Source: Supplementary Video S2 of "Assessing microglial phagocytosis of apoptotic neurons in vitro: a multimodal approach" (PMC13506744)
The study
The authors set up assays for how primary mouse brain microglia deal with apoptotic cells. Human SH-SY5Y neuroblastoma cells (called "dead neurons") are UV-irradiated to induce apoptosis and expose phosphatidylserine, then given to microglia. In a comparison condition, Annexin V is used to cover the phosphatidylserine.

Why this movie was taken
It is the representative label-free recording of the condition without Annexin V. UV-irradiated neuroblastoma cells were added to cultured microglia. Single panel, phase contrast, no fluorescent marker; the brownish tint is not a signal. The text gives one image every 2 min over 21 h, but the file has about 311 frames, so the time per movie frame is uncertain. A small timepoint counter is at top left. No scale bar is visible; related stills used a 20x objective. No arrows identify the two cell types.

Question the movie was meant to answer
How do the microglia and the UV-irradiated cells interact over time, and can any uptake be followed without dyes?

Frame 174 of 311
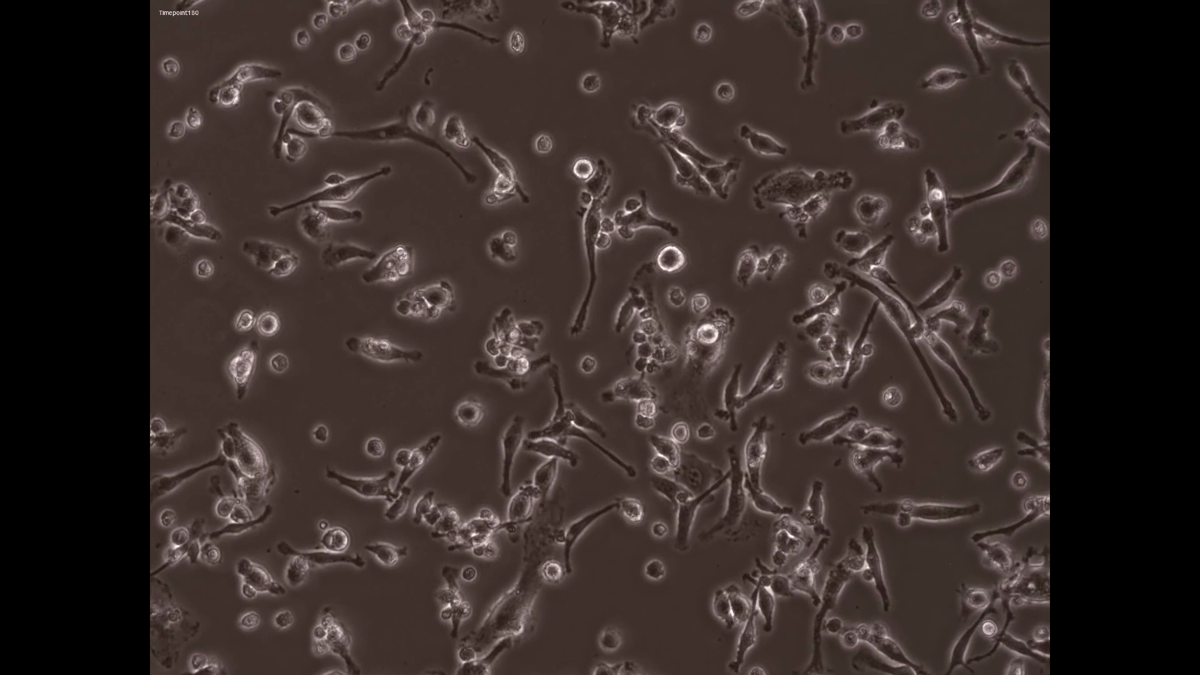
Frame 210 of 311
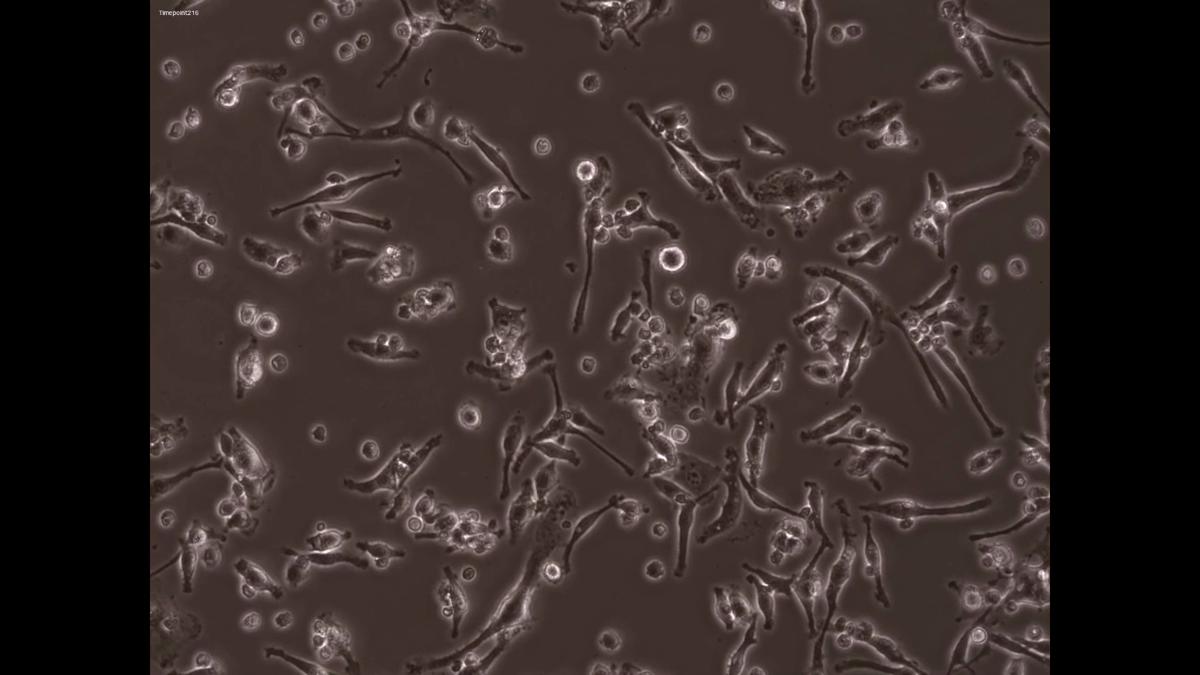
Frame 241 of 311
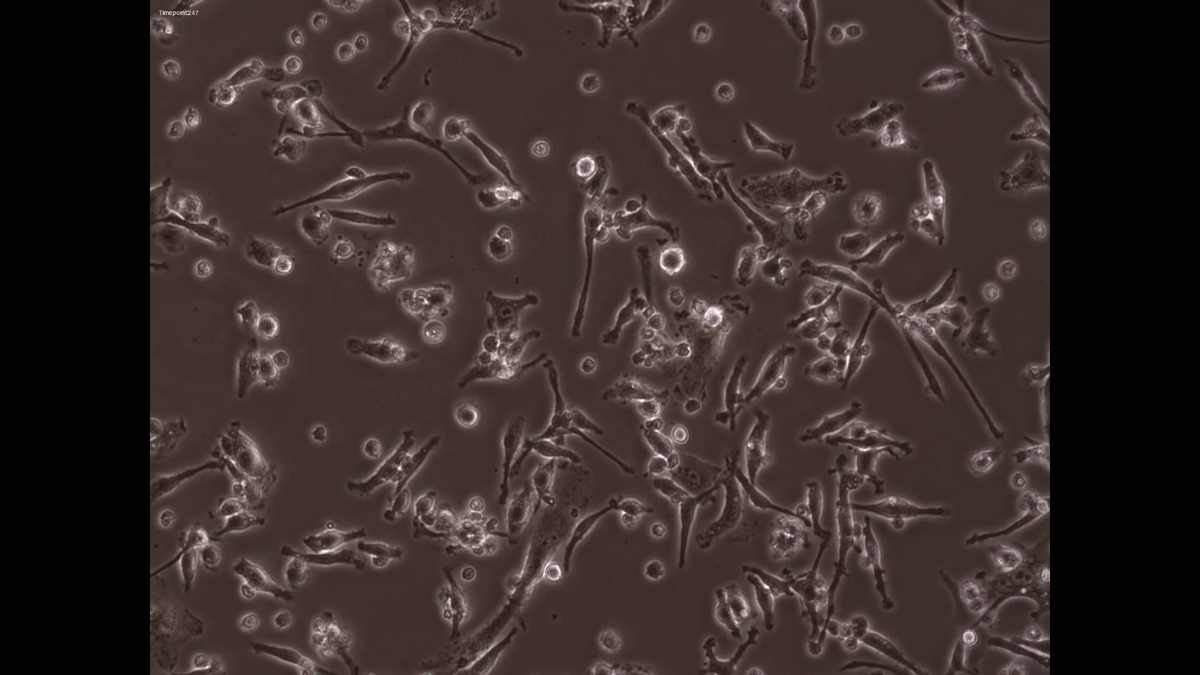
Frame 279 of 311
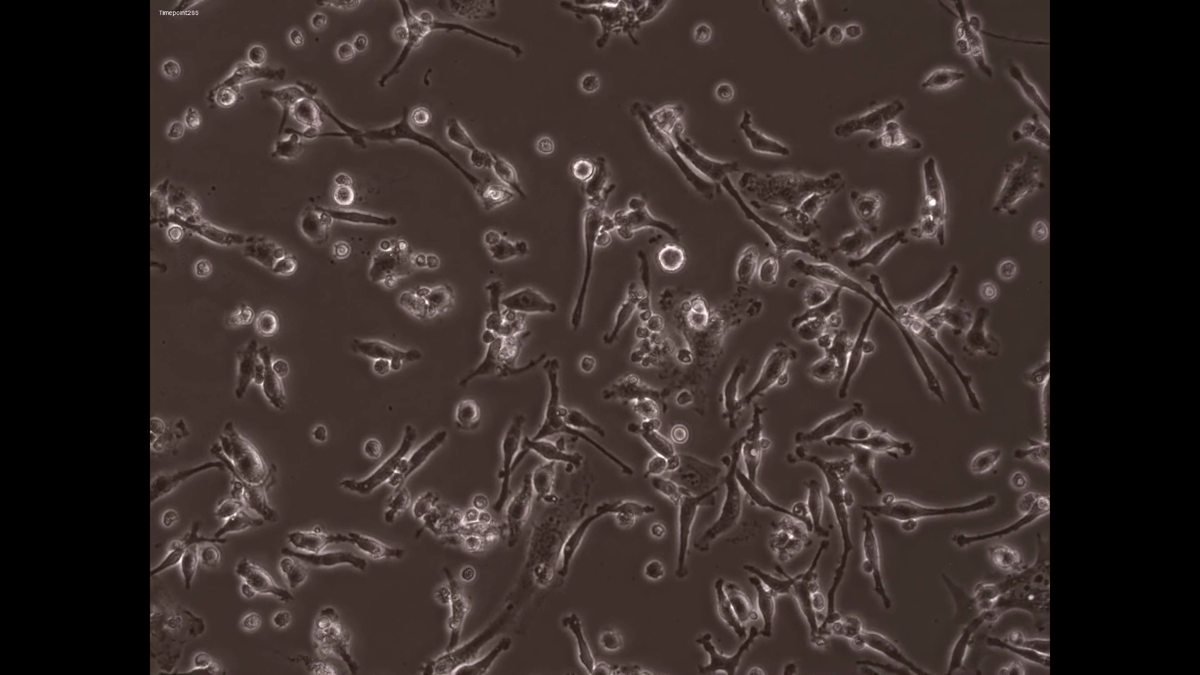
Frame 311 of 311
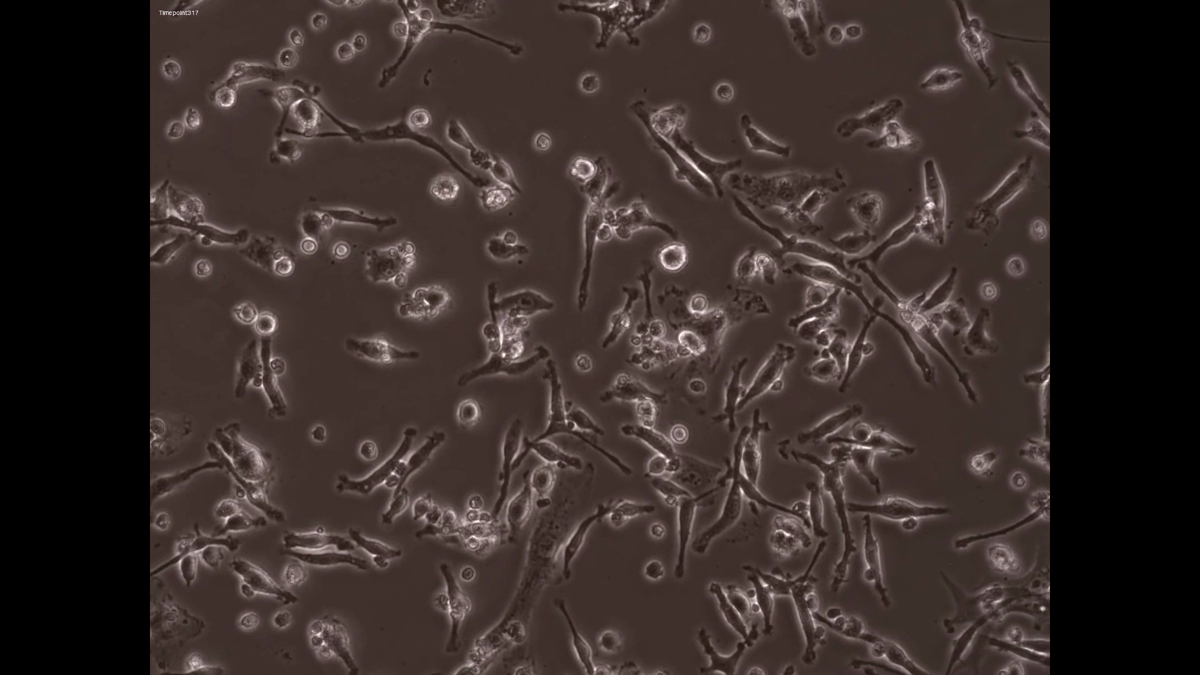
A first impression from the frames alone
The blebbing partner may have been taken into the ragged column rather than floating away. Seen: the partner is round and bright-rimmed at frame 241 and granular with a blebbed fringe at 249. By 257 it is no longer outlined. A granular patch lies within the column's outline at 257 and 266, about one to two partner-widths from the partner's last position. It is clearer at 275-279 and then moves along the cell through 284 and 293. My notes treated the loss of the partner and the travelling granular body as separate events. Their closeness in place and time makes one sequence plausible: the partner was tethered for hours while smooth, then taken up whole or in pieces once it blebbed. Established: late apoptotic blebbing and fragmentation can make corpses easier to engulf. Inference: corpse stage, not contact time, may have limited uptake here. The column's own nucleus, a surface remnant or a body passing underneath could look the same.

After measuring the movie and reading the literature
Blebbing corpse floated away and was not eaten
In the one event examined, a dead cell held beside a long microglia-like cell for hours blebbed, came loose and drifted away, while the granular lump thought to be its engulfed remains was already on or in that cell before the blebbing began.

First, what cannot be tested: phase contrast has no label, so cell identity, apoptotic stage, and whether the granular body is inside the column are not shown. Figure 6 of the paper could not be opened. This is one event.

The question was whether a dead cell held for hours beside a long microglia-like cell was engulfed once it blebbed. In the one case examined it was not.

The ingredients are real. The round partner sits in place from at least frame 72 and barely moves from 150 to 251. It gains a fringe of small dark blebs from 244. Later a granular body is plain in or on the column and moves along it. Joining the two came from the gap between sampled stills.

Every frame in that gap exists. After background subtraction the partner's centre moves steadily away from the column, from x 552 at frame 250 to 586 at 254, 623 at 255, 732 at 256 and 957 at 257, then is gone. Enlarged frames show a bright core with its bleb fringe throughout. The large jumps at 255-257 are linked by appearance, but the core is clearly detached by 254. The field moves no more than 0.4 px.

The granular body is also present earlier. By eye it is separate from about frame 220. Backward tracking places it some 38 px from the intact partner before and during blebbing, and two forward tracks from 234 and 241 reach the same body. These tracks disagree by up to about 15 px, less than the separation. It is not the nucleus, which is visible separately. Each of these meets a refutation condition the first reader set.

The best account is two independent objects: one corpse that blebbed and floated off, and another already riding on or in the column. A similar riding body is seen in Video 3. Against a wholly clean answer, a few loose blebs at 251-254 might have been retained, though none is seen entering.

So the inference that corpse stage limits uptake loses its support here. Release after blebbing is seen once; its cause is untested, and shrinkage or medium flow suffices.

The paper already defines attached-but-not-engulfed corpses (Figure 6 legend), and the partner fits until it leaves. Better uptake of processed late apoptotic remnants is known elsewhere (PMC4047901), but this movie does not show it. The search for repeats was not sensitive enough to count as a negative.

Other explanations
1. Partner taken up whole (first reader). For: nearness in sparse stills. Against: core measured leaving at 252-257; B already present. About 1%.
2. Partner left but some blebs were taken up. For: dark fragments between column and partner at 251-254. Against: none seen entering; nearly gone by 255; dark granules were in the column before blebbing. Cannot explain B. About 15% as a minor extra; needs a label.
3. B is the column's nucleus. Against: separate oval nucleus. About 2%.
4. B is stuck on or under the column, not inside. For: bulge at 240-243, own halo at 256-264. About 50%; does not rescue the finding.
5. Drift, splice or focus artefact. Against: shift at most 0.4 px and frame differences 3.29-3.82 across 240-294. About 1%.
Rivals 2 and 4 can be true together with the best explanation, so these do not sum to 100%.

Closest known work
Nearest: PMC13506744 (opened), the attached-but-not-engulfed class; same state before blebbing, differs in that this partner later blebs and leaves. PMC4047901 (opened, passages): serum-processed late apoptotic Jurkat remnants are phagocytosed better by monocytes; same idea of corpse stage affecting uptake, different cells and bulk assay; this movie gives no support to it. PMC4917652 (abstract opening only): clusterin promotes uptake of late apoptotic cells. PMC5797608 (opened, no matching passage): not used. Nothing is left as new.

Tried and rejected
Threshold tracking of the partner failed after 251 and template tracking slipped off it after 251; background subtraction then recovered it in all frames 248-257. An automatic search for long-lived round objects that vanish gave 102 tracks in the main movie and 51 in Video 3; the endings of 12 from each were viewed with no second bleb-then-uptake case noticed. It ended the known partner's track early, at 213, so it is not a valid negative. Tests the stage claim would need (target and microglia labels, pH dye, confocal stacks, many events) cannot be run on this movie.

